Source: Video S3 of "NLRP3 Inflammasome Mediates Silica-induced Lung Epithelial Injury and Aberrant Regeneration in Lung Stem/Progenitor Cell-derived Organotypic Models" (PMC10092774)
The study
The authors take lung stem/progenitor cells from neonatal C57BL/6 mice, grow them as floating lungospheres, then culture them either as a flat air-liquid interface layer or as 3D organoids in Matrigel. They use both models to test how silica particles, with or without the NLRP3 inflammasome inhibitor MCC950, affect the airway epithelium.

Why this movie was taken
It is part of the basic description of the 3D model. It shows a lung organoid, a closed structure with a lumen, grown in Matrigel in airway differentiation medium. No silica or inhibitor treatment is mentioned for this movie. The view is a single panel of what looks like unstained transmitted light; no fluorescent marker is mentioned, so colour reports nothing specific. Culture age, magnification, scale and frame interval are not given for this movie, and no clock or scale bar is visible in the frames supplied.

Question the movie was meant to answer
Is there any movement in a living organoid, and if so, what moves, where and in what manner?

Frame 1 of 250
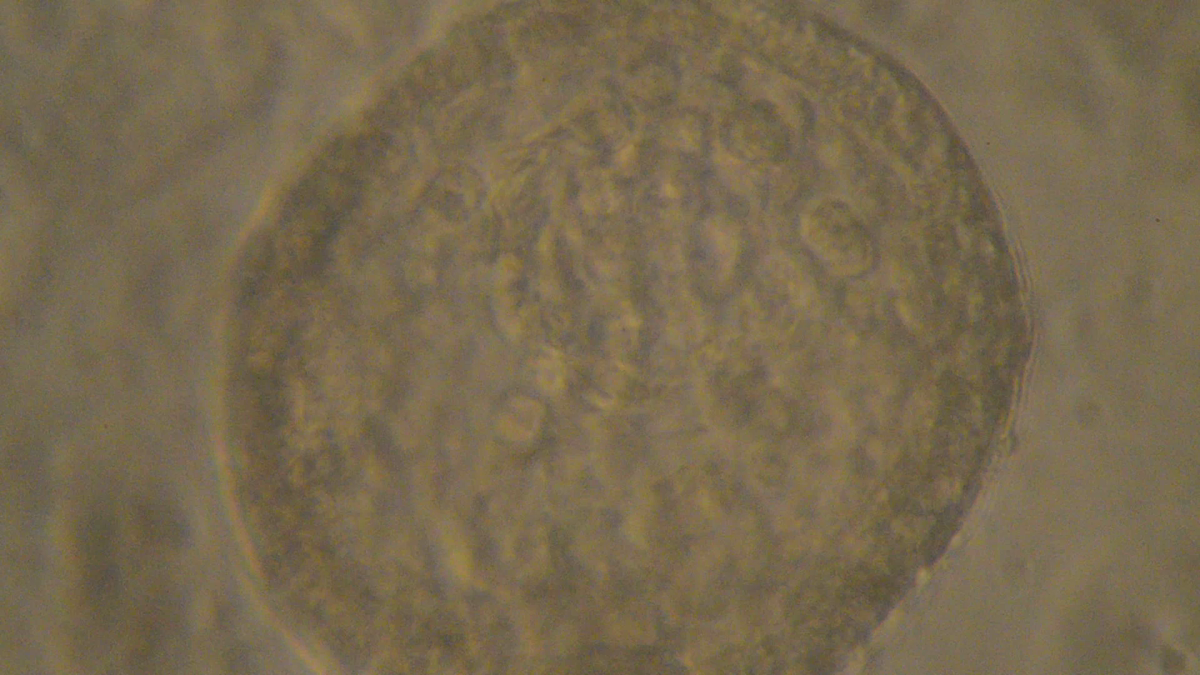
The organoid is a hollow epithelial ball grown from lung stem/progenitor cells, and it is intact and smooth-edged here. In airway organoids of this kind, the cells usually turn their basal side to the Matrigel and their apical side to the enclosed lumen. Progenitors there can mature into secretory cells, which release mucus and fluid, and multiciliated cells, whose dynein-driven cilia beat many times a second. In the airway that beating clears mucus; in a closed ball it can only stir what is trapped inside. The movie asks whether this epithelium does mechanical work: beating cilia should produce fast local flicker or circulating luminal contents, whereas cell crawling or rotation of the whole ball would be slower, and drift would carry everything together.

The wall appears as a denser rim, probably because light passes edge-on through more cell material there. Inside it lie rounded, cell-sized bodies and a patch of streaky, granular material off-centre. These may be shed cells and mucus in the lumen, but without staining they could also be wall cells above or below the focal plane. Cilia cannot be resolved, and one still frame cannot show motion, so differentiation into ciliated cells remains to be tested.

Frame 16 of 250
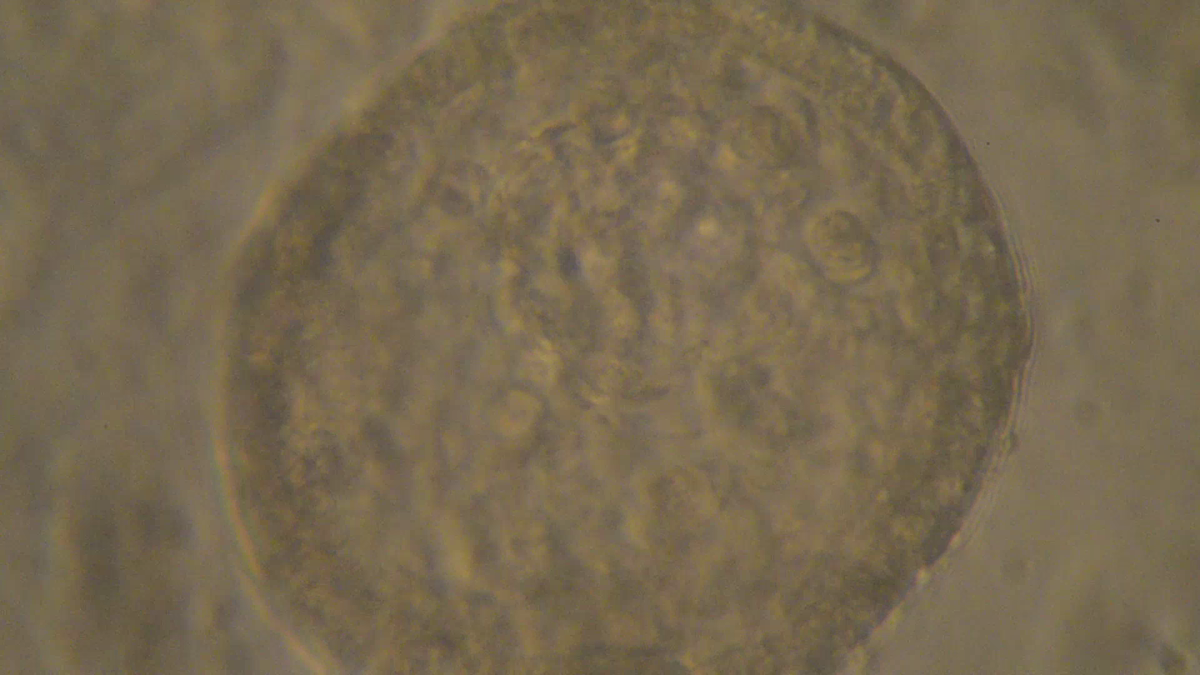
The organoid's inner contents are turning, clockwise as viewed, inside a wall that stays put. Around the off-centre patch, material moves in one rotational sense: a pale ring-like body at the patch's far lower edge climbs, the dark body under the upper wall moves toward the side wall, and the rounded body beside that wall descends, each by about a tenth of its width. Within the patch, a broad pale area narrows to a bright spot and shifts toward the far side while a dark spot deepens, as bodies would if they also changed depth while turning.

Because the rim neither moves nor loses sharpness, drift, rotation of the whole ball and refocusing cannot explain this. Ciliary stirring of loose cells and mucus is the likeliest cause: healthy human airway organoids show a directional spin of luminal mucus when their cilia beat in coordination, and lose it when they do not (PMC8647008). No cilia are resolved here, and a crawling inner layer of cells could look similar.

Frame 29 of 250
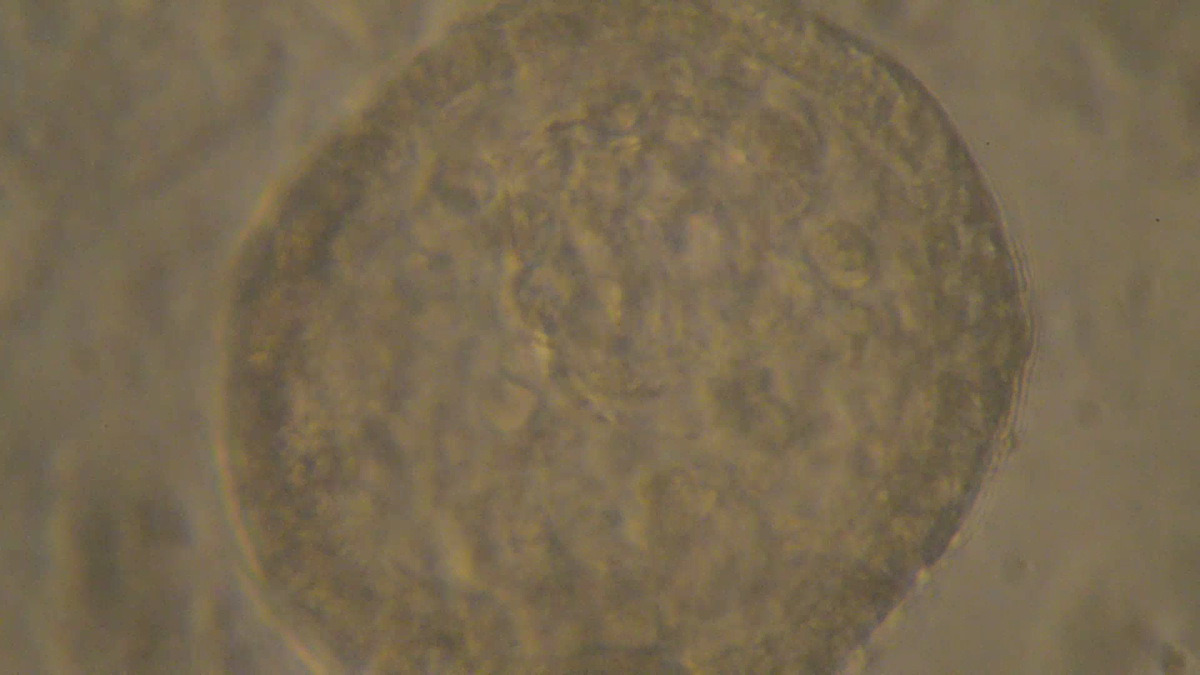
The organoid's contents keep turning clockwise as viewed, by roughly a degree, while its wall stays still. The pale body at the patch's far lower edge climbs again, the rounded body beside the side wall descends by about a tenth of its width, and material under the upper wall moves toward that side. The bright spot in the patch spreads into a broad pale area and edges toward the far side, the dark spot fades, and a ring-like, cell-sized outline becomes clearer at the patch's edge as it moves upward.

Bodies blur and sharpen while travelling, and the equally sharp rim rules out refocusing as the cause, so the turning probably carries them through depth as well, as if its axis were tilted to the line of view. A mass of cells and mucus swept round by cilia would behave this way. The beating itself is not visible.

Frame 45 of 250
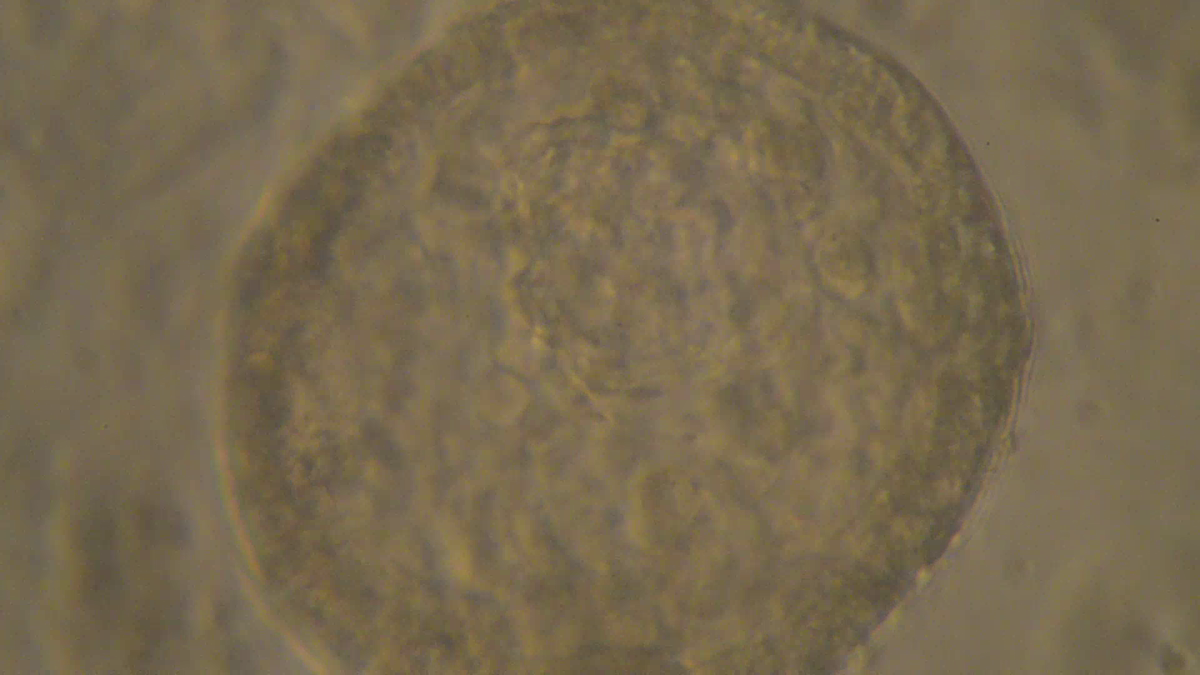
The organoid's contents continue their clockwise turn at about the same small step. The rounded body beside the side wall moves down by about a tenth of its width, the one under the upper wall moves toward it, and the pale body at the far lower edge climbs. The change is not confined to one pocket: the middle of the streaky patch moves too, toward the far side, as material below the turning centre should. Its pale area gains a dark, curved upper edge on the way and then breaks into fainter streaks, while the ring-like outline at the patch's edge loses its shape.

Reshaping on top of the shared rotation suggests that the mass is not rigid; cells and mucus probably tilt, deform and change depth as they are carried. The still wall means that the force acts inside the organoid. Cilia on the apical surface are the likely source, though none is resolved.

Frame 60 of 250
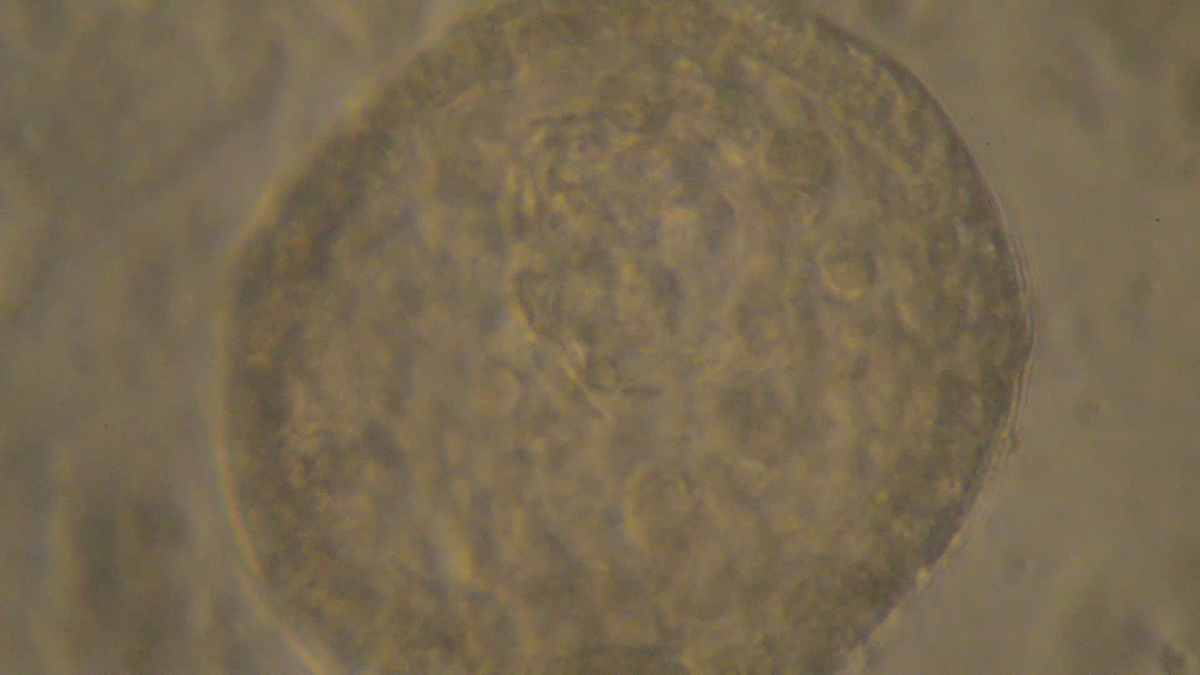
The organoid's contents advance in the same clockwise direction, though by the smallest step so far. The pale body at the far lower edge climbs and the dark body under the upper wall moves toward the side wall, each by about a tenth of its width; the rounded body near that wall descends less. In the streaky patch, the pale area gathers into a compact bright spot with a dark spot below it. It has shifted farther toward the far side, so this is not the material of frame 16 returning to an earlier position. A small ring-like outline at the patch's far edge opens into short parallel streaks as it passes.

A turn that slows without reversing argues against rocking in a pocket or rhythmic flexing of the wall. A mass driven steadily by cilia, with its parts changing tilt and depth, fits better, but neither the cilia nor the cause of the slower step can be seen.

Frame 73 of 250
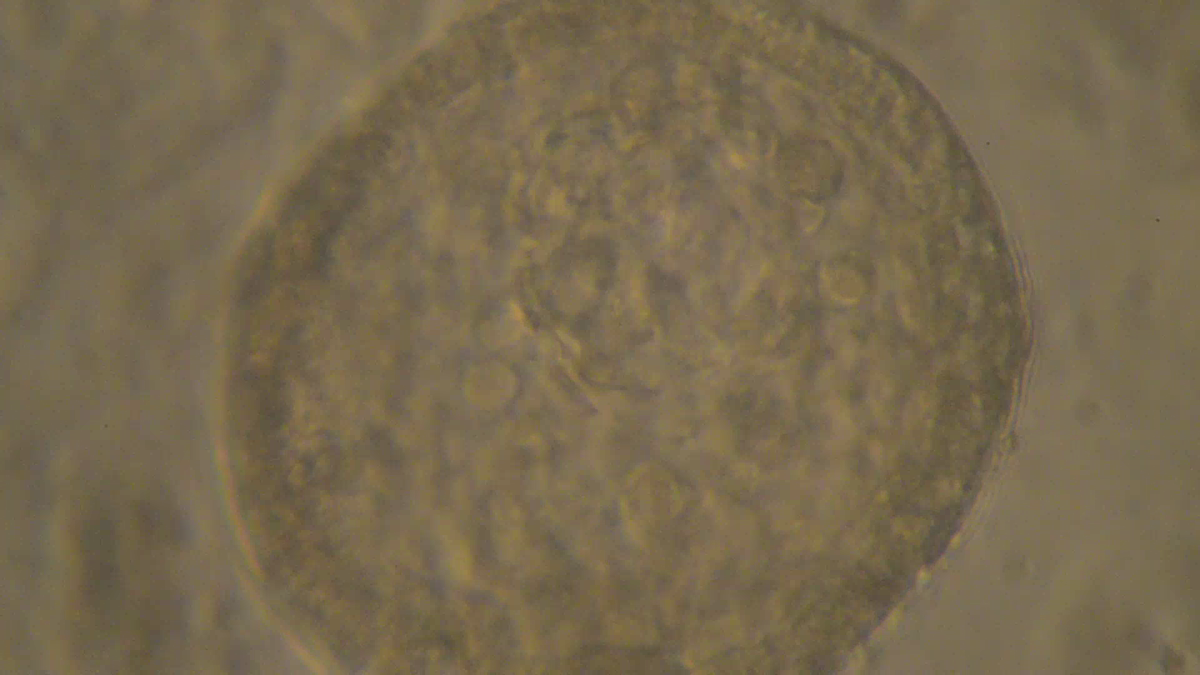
The organoid's clockwise turning picks up again and clearly involves the whole inner mass, while the rim holds. The body under the upper wall moves down toward the side wall and gains a clear outline, the ring below it descends, and the pale body at the patch's far lower edge climbs, each by about a tenth of its width. In the patch, the bright spot fades to a faint glint while the dark spot below it stays strong, and the dark-edged outline moves upward as it opens into a pale centre under a broad dark cap.

Movement in opposite directions on opposite sides is rotation, not a shared shift or focus change. The gains and losses of outline are probably bodies passing through the focal plane as they are carried round. Ciliary stirring fits this one-way movement; individual cilia remain unresolved.

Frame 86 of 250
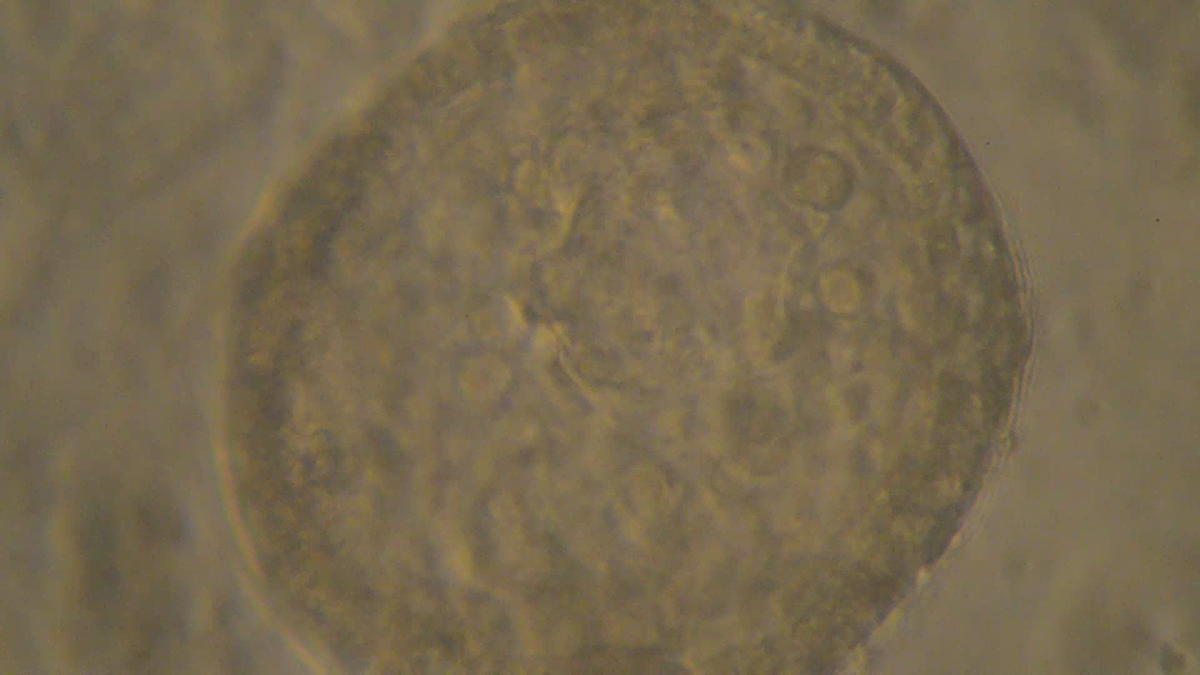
The organoid's inner mass turns a little faster, still clockwise as viewed. The upper body near the side wall gains a complete dark outline and travels diagonally down by about a fifth of its width; the ring below it descends and sharpens, and a thin curved boundary emerges beside them, perhaps a cell edge or mucus strand. On the opposite side, the pale body climbs past a bright knot at the end of the strand. Meanwhile the dark-capped pale centre fades and an oblique dark fold develops above it.

The small shifts differ in direction because they lie on different sides of one rotation. The wall is equally sharp throughout, so bodies that sharpen together are probably rising into focus on a tilted path. Coordinated ciliary beating could keep such a mass turning one way. A migrating cell layer cannot be excluded from the frames alone, and no beating is seen.

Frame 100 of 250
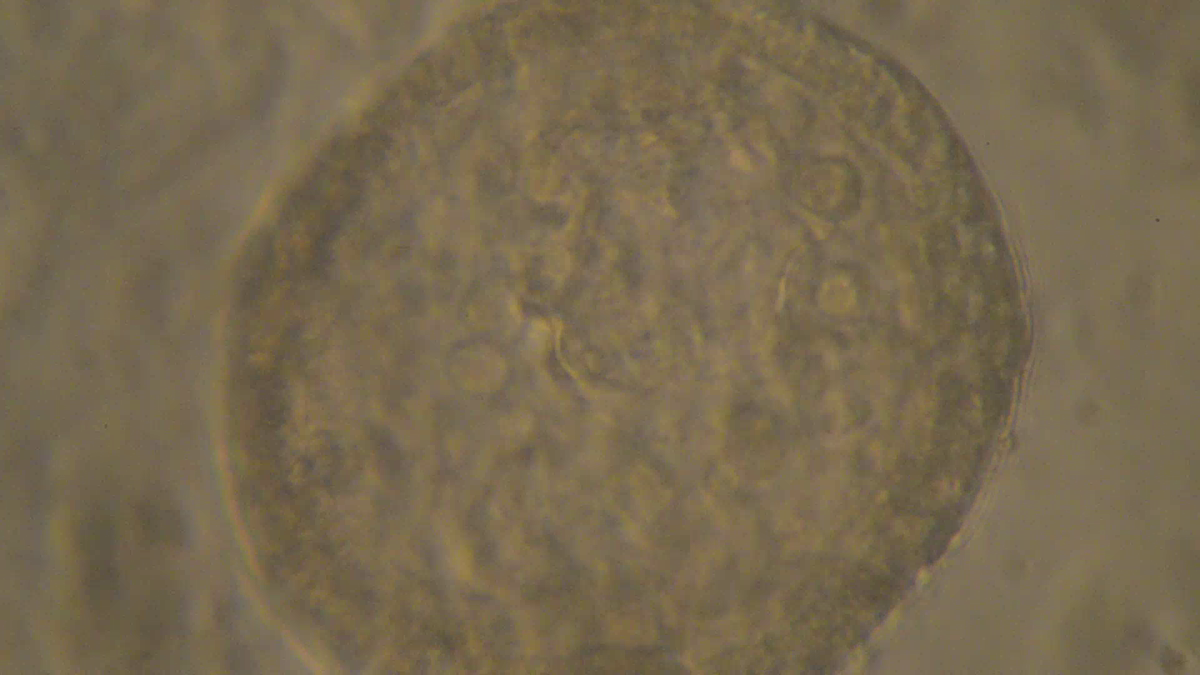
The organoid's contents keep turning clockwise, and the bright knot at the strand's upper end moves with them. The knot climbs along the far side, as does the pale body outside it. Opposite, the upper body near the side wall moves diagonally down and changes from a dark-edged disc to a thick ring around a pale centre, while the body below descends slightly as its own ring clears. The curved boundary beside them shortens to a bright sliver. In the patch, the oblique dark fold breaks up as a compact dark spot forms, and the paired streaks below the knot draw into one bent strand.

A disc becoming a ring is what a sphere shows when its depth changes, and the steady wall means that the body itself is changing depth. The moving knot suggests mucus or a cell edge being drawn along by the turning mass. Cilia probably supply the force, but they are not resolved.

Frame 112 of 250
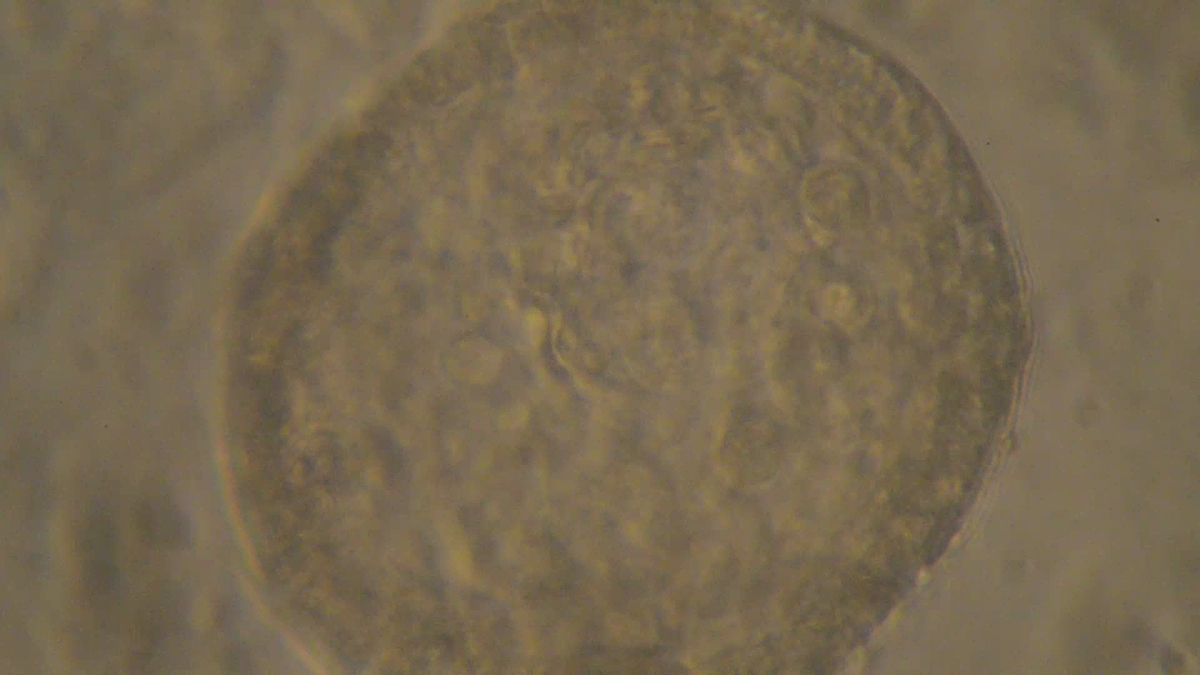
The organoid's clockwise turning continues, so its bodies are not returning to earlier states even where their outlines look reversed. The upper rounded body near the side wall moves diagonally down by more than a tenth of its width as its thick ring opens into a broader disc with a bright crescent. The body below it descends and loses its ring, and the sliver beside them fades. A shaded body beyond the patch becomes rounder and also moves down. On the far side, the bright knot and the pale body both climb. In the patch, the compact dark spot fades as fine curved lines emerge above the persisting bent strand.

Because the wall keeps its position and sharpness, these exchanges of definition are best read as bodies tilting and moving in depth while they circulate. The bent strand remains attached to a moving knot, so it is unlikely to be a fixed cell edge. Ciliary drive remains likely but unseen.

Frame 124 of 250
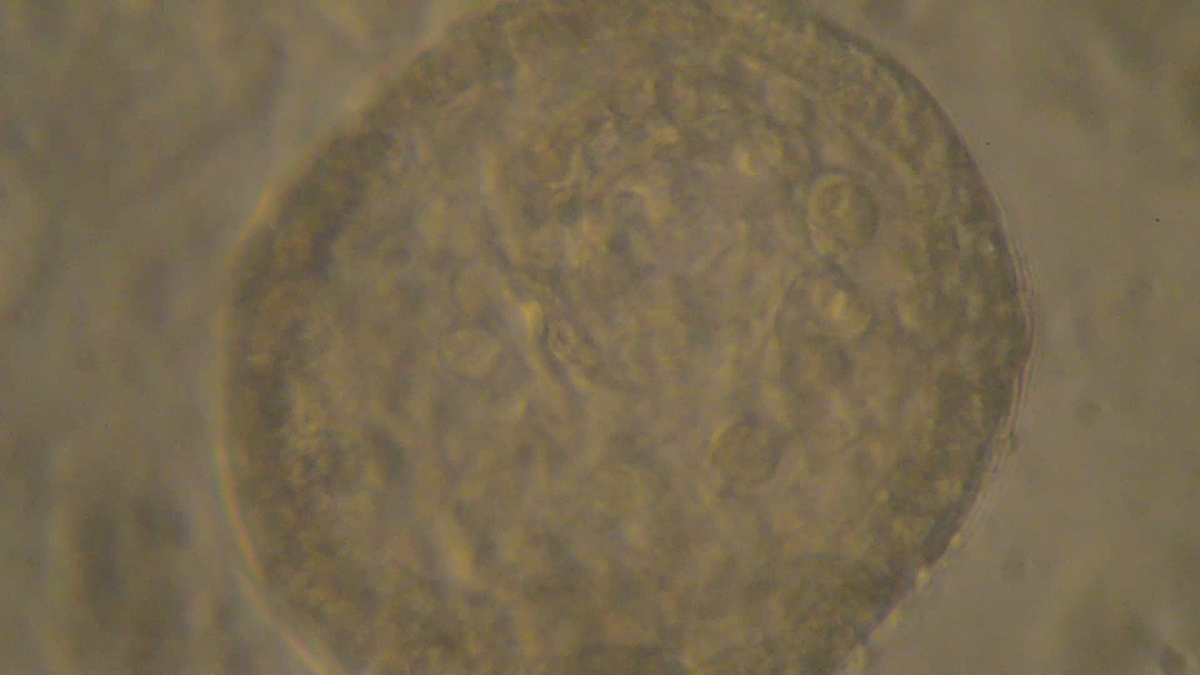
The organoid's inner mass turns about two degrees clockwise, among its larger steps so far. The upper body near the side wall drops along it by about a quarter of its width and regains a dark outline with a smaller ring inside, perhaps a nucleus or vacuole. The body below descends as a curved boundary emerges beside it. Beyond the patch, the rounded body sharpens and moves down and inward, as the bottom of the same circuit requires. On the far side, the pale body and the bright knot climb. The strand's curved part opens into a small, lens-shaped loop beneath the knot.

The loop forms at a moving end, so a strand of mucus or cell edge is probably being bent as the mass carries it, rather than tilting about a fixed anchor. Coherent one-way turning is the expected result of coordinated cilia in a closed lumen, but no beating is resolved here.

